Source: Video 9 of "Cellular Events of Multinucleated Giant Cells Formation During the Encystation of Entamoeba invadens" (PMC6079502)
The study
The authors put trophozoites (the motile amoeba stage) of the reptilian parasite Entamoeba invadens, strain IP-1, into a low-nutrient, glucose-free encystation medium at 25°C. They use live imaging and staining to study the rare multinucleated giant cells (MGC) that appear in these cultures alongside trophozoites and chitin-walled cysts.

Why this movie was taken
It belongs to the live-imaging part on the behaviour of giant cells, probably compressed between slide and coverslip, in the presence of other cells from the culture. Single panel, transmitted light on an inverted microscope; no fluorescent marker is apparent, and no drug treatment is mentioned for it. Frame interval, total duration and scale are not given, and no clock or scale bar is printed.

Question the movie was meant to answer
How do a giant cell and the cells around it behave over time, and does either affect the other?

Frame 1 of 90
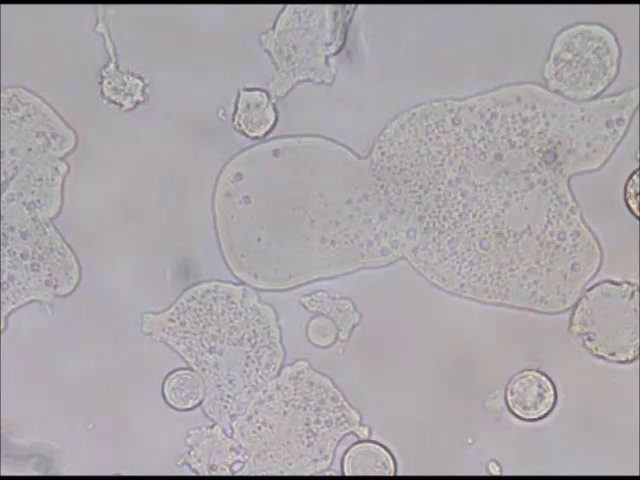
The central giant cell is a single flattened amoeba, far larger than its neighbours, and it appears to be caught in the act of crawling. Entamoeba moves by contracting its actomyosin cortex, which pressurises the cytoplasm and pushes out a blunt lobe where the cortex yields or detaches from the membrane. Here a broad, smooth lobe of almost organelle-free cytoplasm extends from the body, while vacuoles and granules crowd behind a narrowed neck and a few have entered the lobe. That suggests a recent protrusion that endoplasm is beginning to fill, though one frame cannot show direction of flow. The paler patches in the body could be nuclei or vacuole-free cytoplasm; without a DNA stain I cannot count nuclei.

Around it are granular trophozoites, some touching its edge, another large lobed cell or group of cells, and round, sharply outlined cells that are probably cysts or precysts. A small ruffled cell trails a thin strand, perhaps a retraction fibre. In E. invadens, starvation and glucose removal drive trophozoites to round up and build chitin walls, so this mixture fits an asynchronous encysting culture. The movie asks whether the giant cell and its neighbours merely touch, or alter one another's movement, shape or integrity. Contact alone does not show fusion or engulfment.

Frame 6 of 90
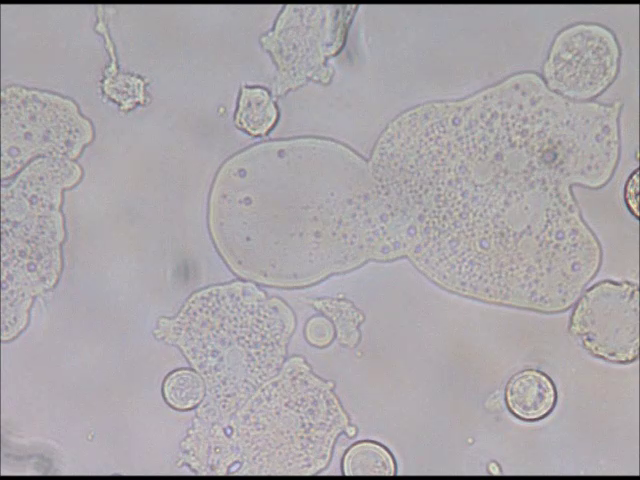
The giant cell is redistributing its contents rather than travelling: its narrow arm at the far end shortens and blunts, the body edge beside the arm bulges up against the round cell there, and the clear lobe's front advances only slightly. This fits cortical actomyosin contracting in one region while cytoplasm pushes outward where the cortex is weaker. The larger vacuoles in the lobe do not move forward with its front; they shift slightly toward the neck, so endoplasm streaming into the lobe gains no support.

The neighbours are remodelling at least as much. In the large lobed mass, the upper lobe advances toward the giant cell while the lower side withdraws, and a sharp boundary now separates two lobes, making two touching cells more likely than one. The trophozoite beneath the giant cell draws in its knobbly tail, probably a uroid, yet keeps contact. The presumed cysts stay put, as expected of non-motile cells.

No fusion or engulfment is visible. All of this appears in one jump between images, so speeds and order cannot be read.

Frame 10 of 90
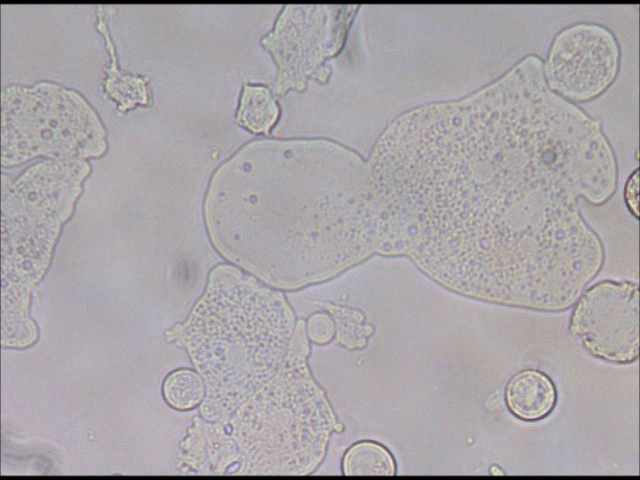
The giant cell keeps reshaping in place, with different stretches of its cortex apparently acting independently. Its body pushes a tapered lobe along the round cell it touches, while the far arm loses its pointed corner and rounds into a blunt lobe, narrowing the cleft beside it. The clear lobe advances only slightly, and its few vacuoles drift toward the neck about as far as the front moves outward. Endoplasm is therefore not visibly filling the lobe. Local actomyosin contraction with pressure released elsewhere would explain this, and a large flattened cell may struggle to coordinate a single front.

The trophozoites are more directional. Both cells facing the clear lobe advance toward it, and the lower one also extends a blunt lobe at its opposite end. The trophozoite below swells a blunt, nearly clear bulge along the giant's membrane, and its companion sends a narrow projection up beside it. This could be attraction or simply crawling in a crowded space. The membrane boundaries persist, so there is contact but no visible fusion or engulfment.

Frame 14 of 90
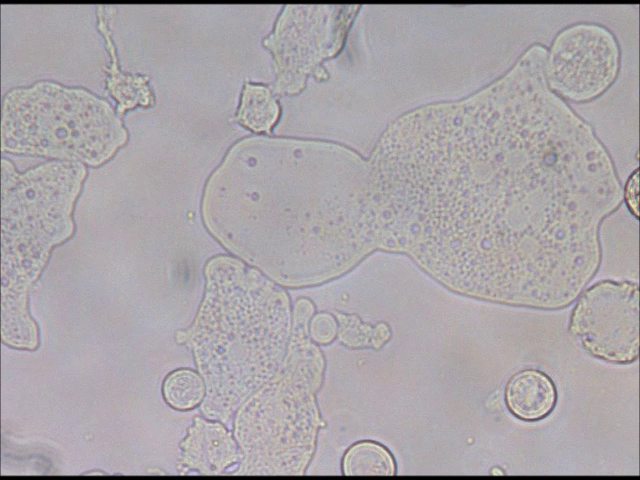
The giant cell is still pushing out its edge in several places without moving off. Its far arm, rounded a moment ago, broadens into the body and draws to a point that reaches the dark-outlined, presumed cyst, so the cleft beside it becomes a shallow notch. The tapered lobe climbs further along the other round cell. The clear lobe's front barely moves and its vacuoles shift slightly back toward the neck, which further weakens the idea of endoplasm streaming into it. Probably local contraction and cortical yielding drive these changes, with adhesion perhaps holding the tips on their neighbours.

The upper trophozoite facing the clear lobe advances behind a thin clear rim and meets the small ruffled cell, while the lower one bulges from its side toward the giant. The trophozoite beneath narrows, drawing in its side while keeping contact with the giant; its companion's thin projection swells into a blunt lobe. Boundaries stay intact, so neither fusion nor engulfment is evident.

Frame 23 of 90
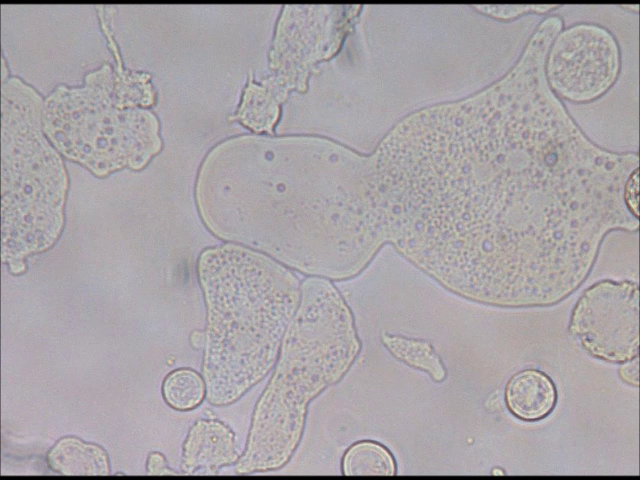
The giant cell is now spreading along its neighbours and still not travelling. Its tapered lobe lengthens into a slender arm past the round cell, while its far arm first rests only a narrow tip on the presumed cyst and then broadens to flank its visible sides. That could be the start of a phagocytic cup or simply spreading around an obstacle; the cyst's far side is out of view. Vacuoles in the clear lobe shift further toward the neck, but the body's fine granules hardly move, so no bulk stream from lobe to arms is visible. Local cortical yielding at each tip would suffice.

The two cells facing the clear lobe prove separate, with a complete boundary between them. The upper one first overlaps the small ruffled cell; the lower then retracts its long tail to a uroid-like knob and moves alongside its neighbour. That weakens the case for attraction to the giant.

Beneath the giant, the companion trophozoite first presses against a small round body, then crawls up until it touches the clear lobe, lying where that body had been, while the other trophozoite shortens. The body is gone; engulfment, overlap or displacement could explain this. No fusion is visible.

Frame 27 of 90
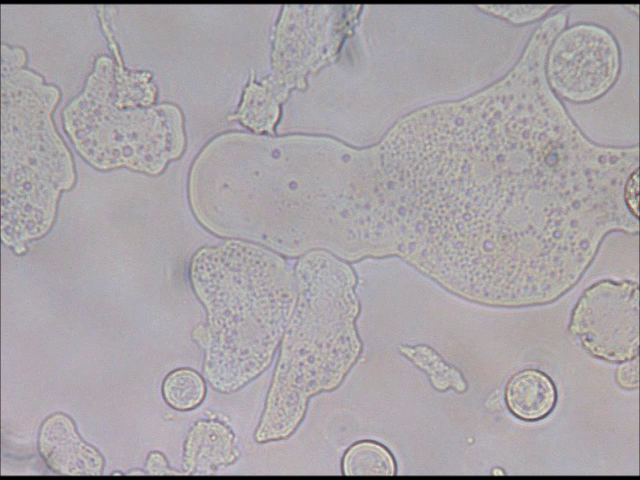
The giant cell is reshaping its clear lobe, possibly under pressure from a neighbour. The lobe's front creeps forward while its lower side draws in, exactly where the companion trophozoite presses up from beneath, retracting its own rear. The lobe narrows and the neck's lower notch opens out. The trophozoite may be indenting a soft cortex or filling space that the giant's own contraction vacated. Vacuoles still drift toward the neck, while the far arm and slender arm hardly grow. The far arm has not closed further around the presumed cyst, as a progressing phagocytic cup should.

The upper trophozoite separates from its neighbour and advances toward the giant behind a broad clear cap. Granules line up behind the cap, as expected if a bleb has formed ahead of an old cortex that still holds organelles back. It also extends on either side of the stationary ruffled cell, either wrapping it or crawling around it. No fusion or completed engulfment is visible.

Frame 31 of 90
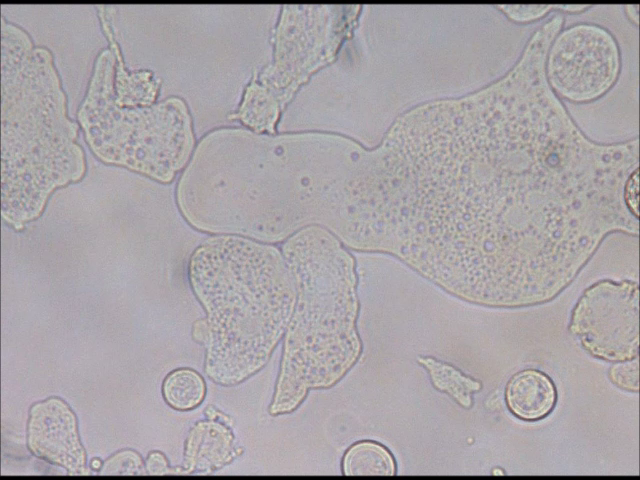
The giant cell's clear lobe is now being reshaped from beneath. The companion trophozoite drives a smooth, rounded dome deeper into the lobe's underside while drawing in its tapered rear, and the giant's membrane curves around the dome. That convex fit strengthens the idea that the neighbour is indenting a soft cortex, though the giant may also be contracting there. The lobe's front advances a little as several vacuoles shift toward the neck, so displaced cytoplasm may be going both ways. The arms and the body barely change.

The upper trophozoite reaches the giant's front and flattens against it. Granules now fill most of its former clear cap, leaving a thin rim, as expected if the old cortex behind a bleb breaks down and endoplasm flows in. It stays beside the ruffled cell without enclosing it further, which favours crawling around over engulfment. The cell behind also advances to touch it, consistent with crowding as much as attraction to the giant. The membrane boundaries persist, with no visible fusion.

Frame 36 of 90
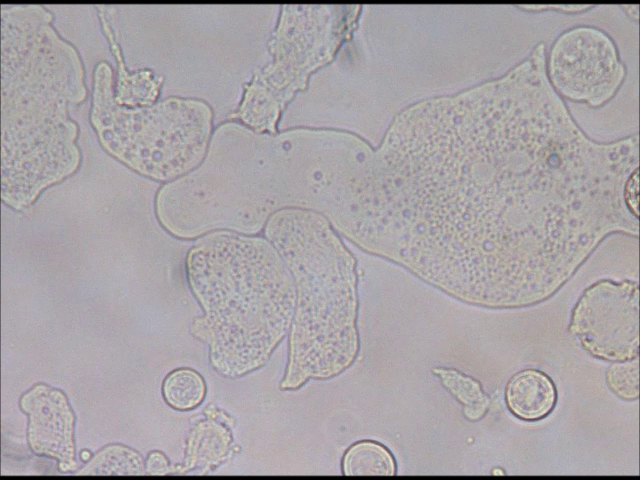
The giant cell's clear lobe is being squeezed between neighbours and yields like a soft, pressurised sac. The upper trophozoite has pushed a broad facet into its front, and the companion's dome sinks deeper from beneath as its rear shortens. The lobe's tip advances through the gap between the upper cell and the lower trophozoite. Small inclusions near the tip move forward while vacuoles nearer the neck shift back, so cytoplasm is probably displaced both ways. Active contraction by the giant could contribute. The intact boundaries argue against fusion here.

The giant's slender arm retracts as the adjacent round cell pushes out a bleb-like bulge, so I was wrong to group that cell with immobile cysts: it is more likely a rounded trophozoite or a precyst without a rigid wall.

Granules now reach the upper trophozoite's leading edge, and it pulls away from the cell behind, which puts out a clear lobe of its own but does not follow. That weakens the idea of a shared attraction to the giant.

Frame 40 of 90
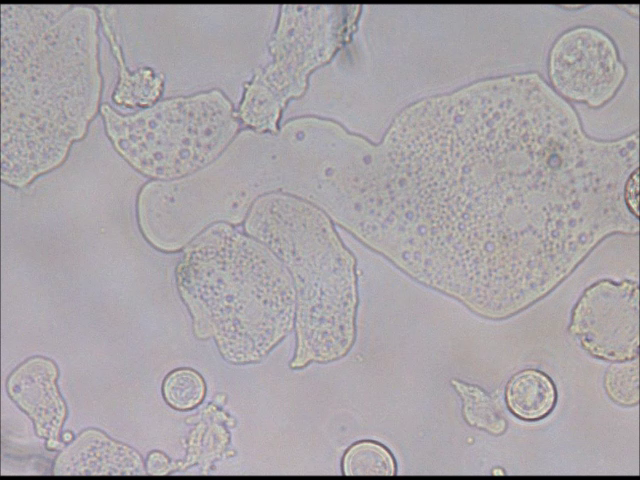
The giant cell's clear lobe is being squeezed into a narrow waist and gives way at both ends. The upper trophozoite spreads along its top, while both trophozoites beneath push further up into its underside. The tip slides forward past them, carrying small inclusions. Near the neck, vacuoles shift back and the lobe swells into a rounded shoulder, the two-way displacement expected of a pressurised, compliant cell. Active contraction by the giant could add to this.

The giant has now withdrawn its slender arm, and its body bulges to a blunt corner on the opposite side. That probably reflects cortical contraction pushing cytoplasm elsewhere.

The upper trophozoite pulls back the projection that flanked the ruffled cell and turns to wedge toward the granular cell above the lobe, leaving a tapered rear. The ruffled cell stays outside, so this was crawling around, not engulfment. The large cell behind does now follow: granules fill its former clear lobe and its front reaches that rear. Boundaries persist, with no visible fusion.

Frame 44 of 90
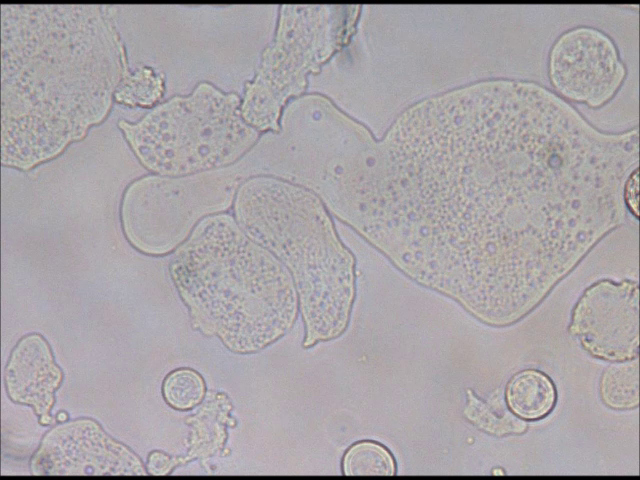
The giant cell's clear lobe is being pinched into a dumbbell, with cytoplasm apparently squeezed out of its waist. Above, the upper trophozoite still lies along it; below, the companion drives its dome upward while pulling in its rear. As the waist thins, the tip swells into a smooth bulb beyond the neighbours and the shoulder near the neck rises, carrying a vacuole with it. The tip's front outpaces its few inclusions, so mostly clear cytoplasm, or a local bleb, probably fills the bulb. Continuous boundaries show neither fusion nor scission.

The giant's body rounds off where the slender arm was and bulges further on the opposite side. The far arm's lower edge draws back from the presumed cyst, which weakens the phagocytic-cup idea further.

The upper trophozoite wedges under the granular cell and sends blunt projections away from the giant. The large cell behind advances onto the ruffled cell instead, so crawling through a crowd explains these movements better than attraction to the giant.

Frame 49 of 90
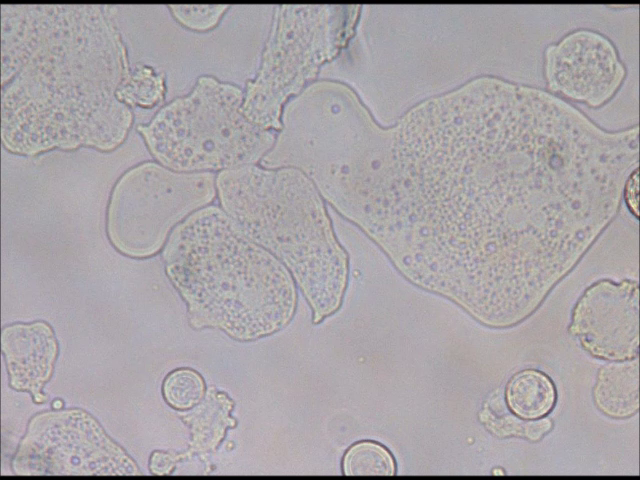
The giant cell has apparently lost the end of its clear lobe: the companion trophozoite pushes its dome through the thinned waist until it meets the upper trophozoite. The far bulb now has a closed rim around a few inclusions, and the stump narrows to a point between the neighbours. The membranes probably pinched together and resealed, since neither piece collapses; a fine tether outside the focal plane cannot be excluded. The severing falls within one jump, so its speed is unreadable.

This fits assisted cytofission, the splitting of a giant cell into pieces. *E. invadens* giants are known to split repeatedly when confined, with nuclei shared unevenly [PMC10543420], and in dividing *E. invadens* 'midwife' trophozoites cut the connection between daughters [PMC6562445]. The bulb shows no obvious nucleus, though without a DNA stain that is uncertain. In another giant from this study the two halves crawl apart and draw out a long thin bridge before it breaks. Here the giant's body granules stay almost still, so the crossing neighbour looks more important than pulling by the giant. Recruitment is unproven.

Vacuoles in the stump shift bodyward, consistent with recoil. The contact between the two trophozoites is faint, probably overlap or close apposition, and does not establish fusion. The large cell behind advances past the ruffled cell toward the upper trophozoite.

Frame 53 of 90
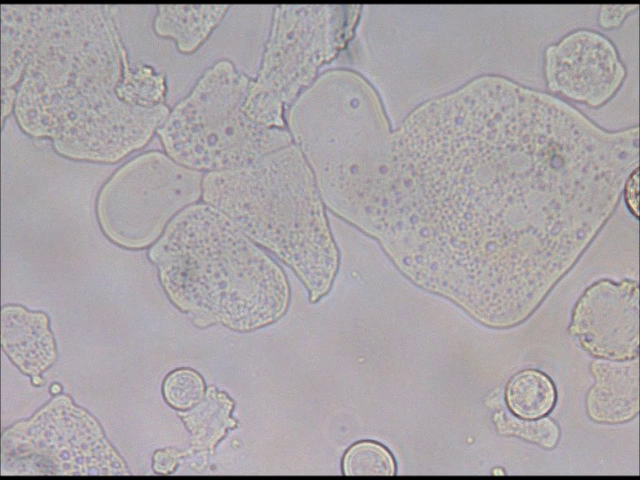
The giant cell's severed lobe now behaves as a separate, intact cytoplasmic fragment, which strengthens the case for pinching and resealing. The stump loses its pointed end and rounds into a smooth dome, carrying its vacuole along, while the fragment draws in its own narrowed end and becomes more oval. Both cut ends therefore probably recoil under cortical tension. The gap between them widens with no tether visible, and neither piece leaks or collapses. The fragment shifts slightly outward without a clear protrusion of its own, so neighbours may simply be nudging it.

The companion trophozoite spreads a broad, finely granular front into the gap and narrows its rear, acting as a living wedge that would hinder rejoining. Its border with the upper trophozoite is faint but traceable, and the upper cell's larger vacuoles stay on their own side, which argues against fusion. The upper cell extends away from the cut, while the large cell behind reaches its rear, continuing the same follow-on crawling. The giant's main body hardly changes.

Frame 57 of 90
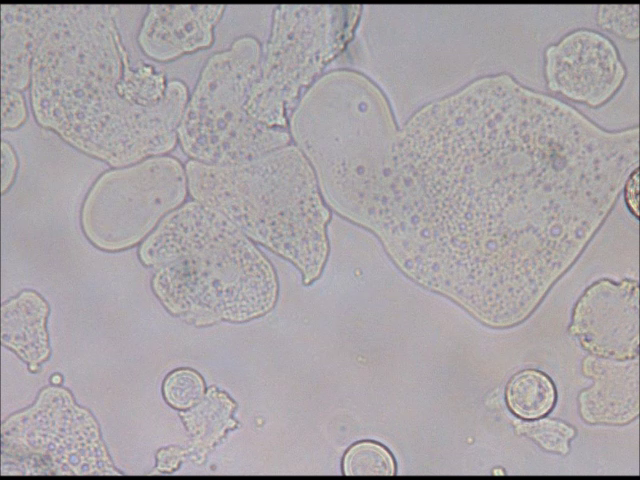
The severed fragment behaves as a soft, membrane-bound piece of cytoplasm that its neighbours push around. It draws in its narrowed cut end, becomes more oval and shifts farther from the giant, while its two dark inclusions separate, so its interior is still fluid. It shows no clear protrusion of its own, and its sides flatten where the large cell behind presses from one side and the lower trophozoite from the other, which supports passive displacement.

That trophozoite's clear bleb has grown into a granule-filled lobe along the fragment, as expected when endoplasm refills a bleb. The companion shortens its rear and advances after the fragment, keeping the gap filled. The upper trophozoite moves farther away, and its border with the companion is now distinct, so the two overlapped or touched rather than fused. The large cell extends a clear lobe around the ruffled cell without enclosing it.

The giant stays in place, its stump smooth and closed, with only a small corner appearing on its body. Losing the fragment has not visibly destabilised it.

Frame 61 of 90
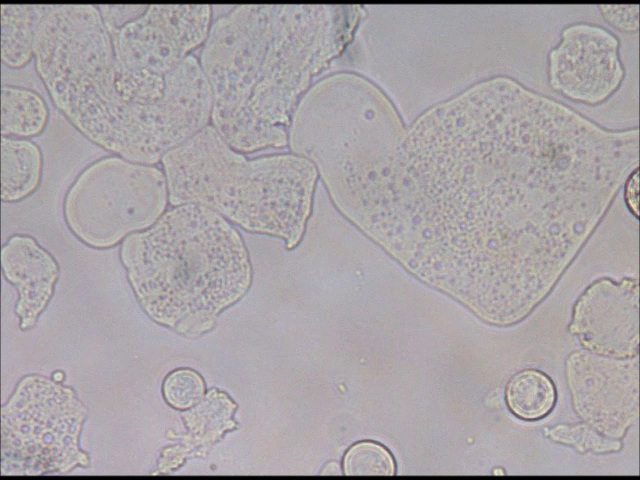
The severed fragment is still being moved like a soft, passive parcel, and it now sits well clear of the giant. It rounds up further and shows no protrusion of its own, flattening only where the large cell, the companion and the lower trophozoite press on it. Cortical tension probably rounds it, and its intact rim shows that the reseal is holding.

The companion follows the fragment and peels off the giant until little more than one corner still touches it. The giant's flank then relaxes from a dent to a smooth line and the small body corner rounds off, so part of its shape was imposed by its neighbour.

The lower trophozoite closes the cleft behind its new lobe as granules fill it, leaving a crumpled, uroid-like rear. The upper trophozoite moves under or over the granular cell; their outlines are hard to separate, so overlap is likelier than proven fusion. The large cell and another arriving cell now surround the ruffled cell, whose outline is fading, so engulfment, which I had discounted, is possible again, although overlap would look the same.

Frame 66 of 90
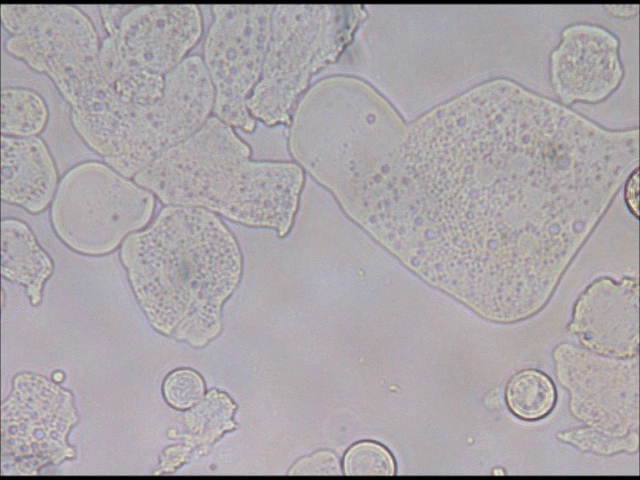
The severed fragment is still a passive, soft parcel: the advancing companion trophozoite pushes it farther from the giant until it meets another granular cell. As the companion's tapered front slides between it and the large cell, the fragment dents on two sides and bulges into a blunt nub between the companion and the lower trophozoite. The nub matches the gap between neighbours, so it is probably squeezed rather than an active pseudopod.

The large cell's granular cytoplasm moves into its front while its side draws in, yet the ruffled cell stays put and its outline is clearer. An engulfed cell should travel with its host, so overlap is again likelier. A boundary also reappears between the upper trophozoite and the granular cell, which fits crossing over without fusion. The lower trophozoite's supposed uroid swells into a lobe, so it may be a new protrusion.

The giant hardly changes and does not pursue its fragment; the companion keeps only a corner contact.

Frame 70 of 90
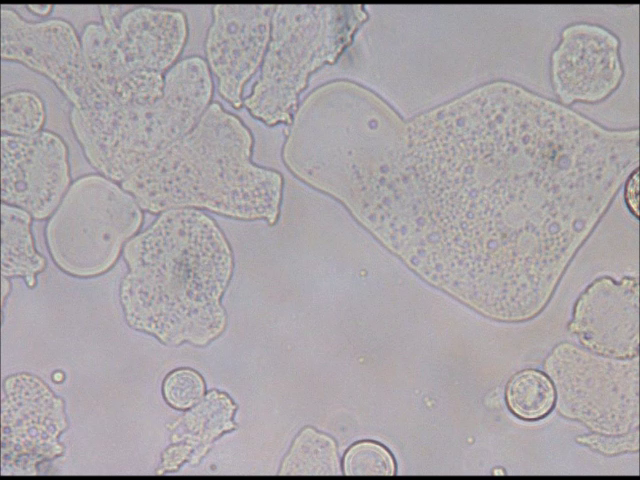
The giant cell is now free of the companion trophozoite, whose last contact corner has drawn in with its shortening rear, opening clear medium between them. The giant does not pursue it; only a slight bulge of its clear lobe moves into the vacated space while the body holds its shape. The separation of the two pieces therefore looks like the work of neighbours, with little response from the giant; any part it played in the cut itself stays open.

The severed fragment is still pushed outward. The granular cell beyond it advances and flattens its outer side, while its nub shortens and broadens as the gap there changes, supporting squeezing over an active pseudopod. Its rim stays closed.

The lower trophozoite's crumpled end spreads and takes in granules, with a ruffled margin, so it was probably a forming lobe rather than a uroid. The companion's border with the large cell fades along part of its length; overlap would explain this without fusion. The upper trophozoite and granular cell now have separate outlines, strengthening the case that they crossed without fusing.

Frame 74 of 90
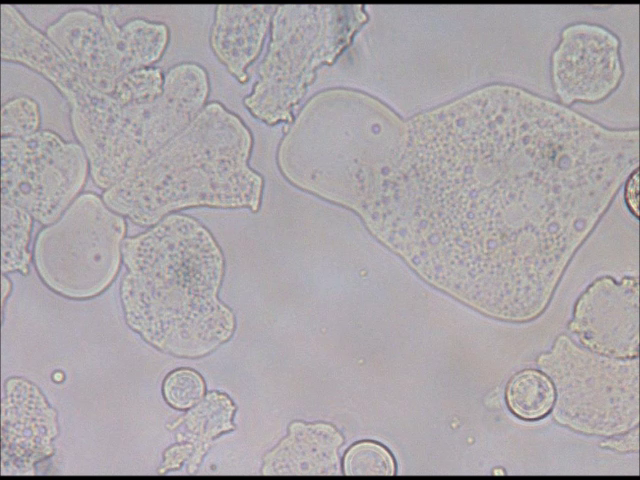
The severed fragment is now being squeezed between two trophozoites and slips out, the clearest sign yet that it moves passively. The granular cell beyond it advances behind a clear cap while the companion's front pushes in from the giant's side, and the fragment becomes pear-shaped: its narrow end sits between them and its rounded bulk shifts into open medium. Its old nub shrinks as that gap changes. Its projected area has stayed within about 1% of its value at frame 61 despite these shape changes, which fits a sealed fluid bag under cortical tension rather than a leaking or growing cell.

The companion draws its rear farther from the giant, and its border with the large cell can be traced again as a thin line along its length, so the earlier fading was probably overlap, not fusion. The lower trophozoite's ruffled end smooths into a rounded, granular lobe, supporting its reading as a protrusion.

The giant's clear lobe advances slightly as its top edge drops and a notch deepens at the lower neck, now without a neighbour pressing there. That points to the giant's own cortical contraction, though its body barely moves.

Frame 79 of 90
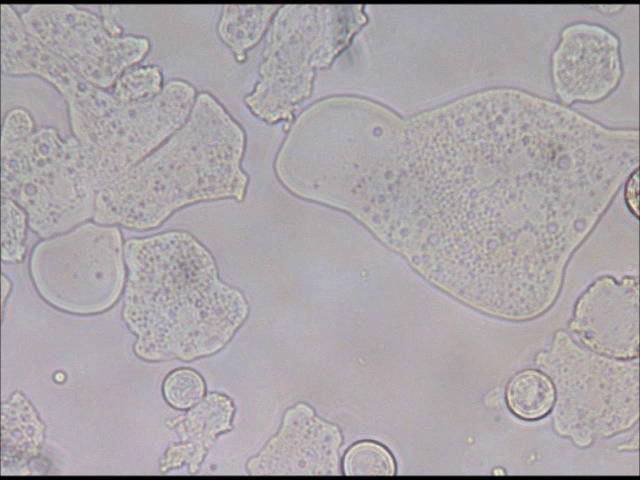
The fragment has been squeezed fully out of the gap. The granular cell's clear cap and the companion's front now meet above it, and its narrow end has collapsed into a nearly flat face with a corner, while its rounded bulk shifts into open medium. It behaves like a fluid sac under cortical tension, and its rim remains closed with no pseudopod of its own.

The granular cell also runs up against the large cell, where their border is hard to trace. The companion's border with the large cell is a sharp cleft along one half and faint along the other. Such borders have returned before, so overlap remains likelier than fusion. The lower trophozoite flattens against the fragment and extends its granular lobe away from it.

The giant, farther from the companion's withdrawing rear, still does not follow. Its clear lobe's top edge drops again, its front advances slightly, and a rounded bulge forms at the body's lower end with no neighbour pressing there, which supports weak cortical contraction of its own.

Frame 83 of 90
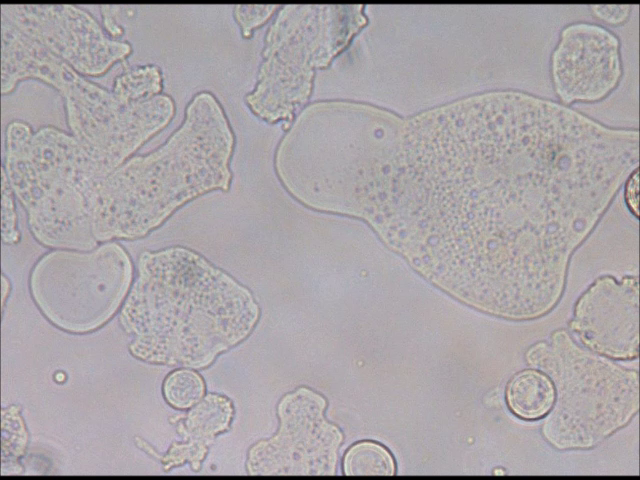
The severed fragment is now indented by the two trophozoites above it, with no sign of moving itself. The granular cell advances down onto it, granules filling much of its former clear cap, and the companion presses beside it. The fragment's flat face becomes a dent, its bulk shifts farther outward, and a smooth shoulder swells beside the companion as the lower trophozoite draws back there. Bulging where support is removed is what a sealed fluid bag should do.

The companion and large cell peel apart along half their contact, the cleft opening into clear medium as both narrow. That confirms separate membranes there, but the cleft's inner end still fades where the granular cell joins them, so overlap is likely and local fusion unresolved. The lower trophozoite extends away from the fragment and reaches a small cyst-like cell.

The giant stays in place. Its clear lobe flattens above and bulges below, deepening the lower neck notch with no neighbour pressing there, again suggesting weak contraction of its own cortex.

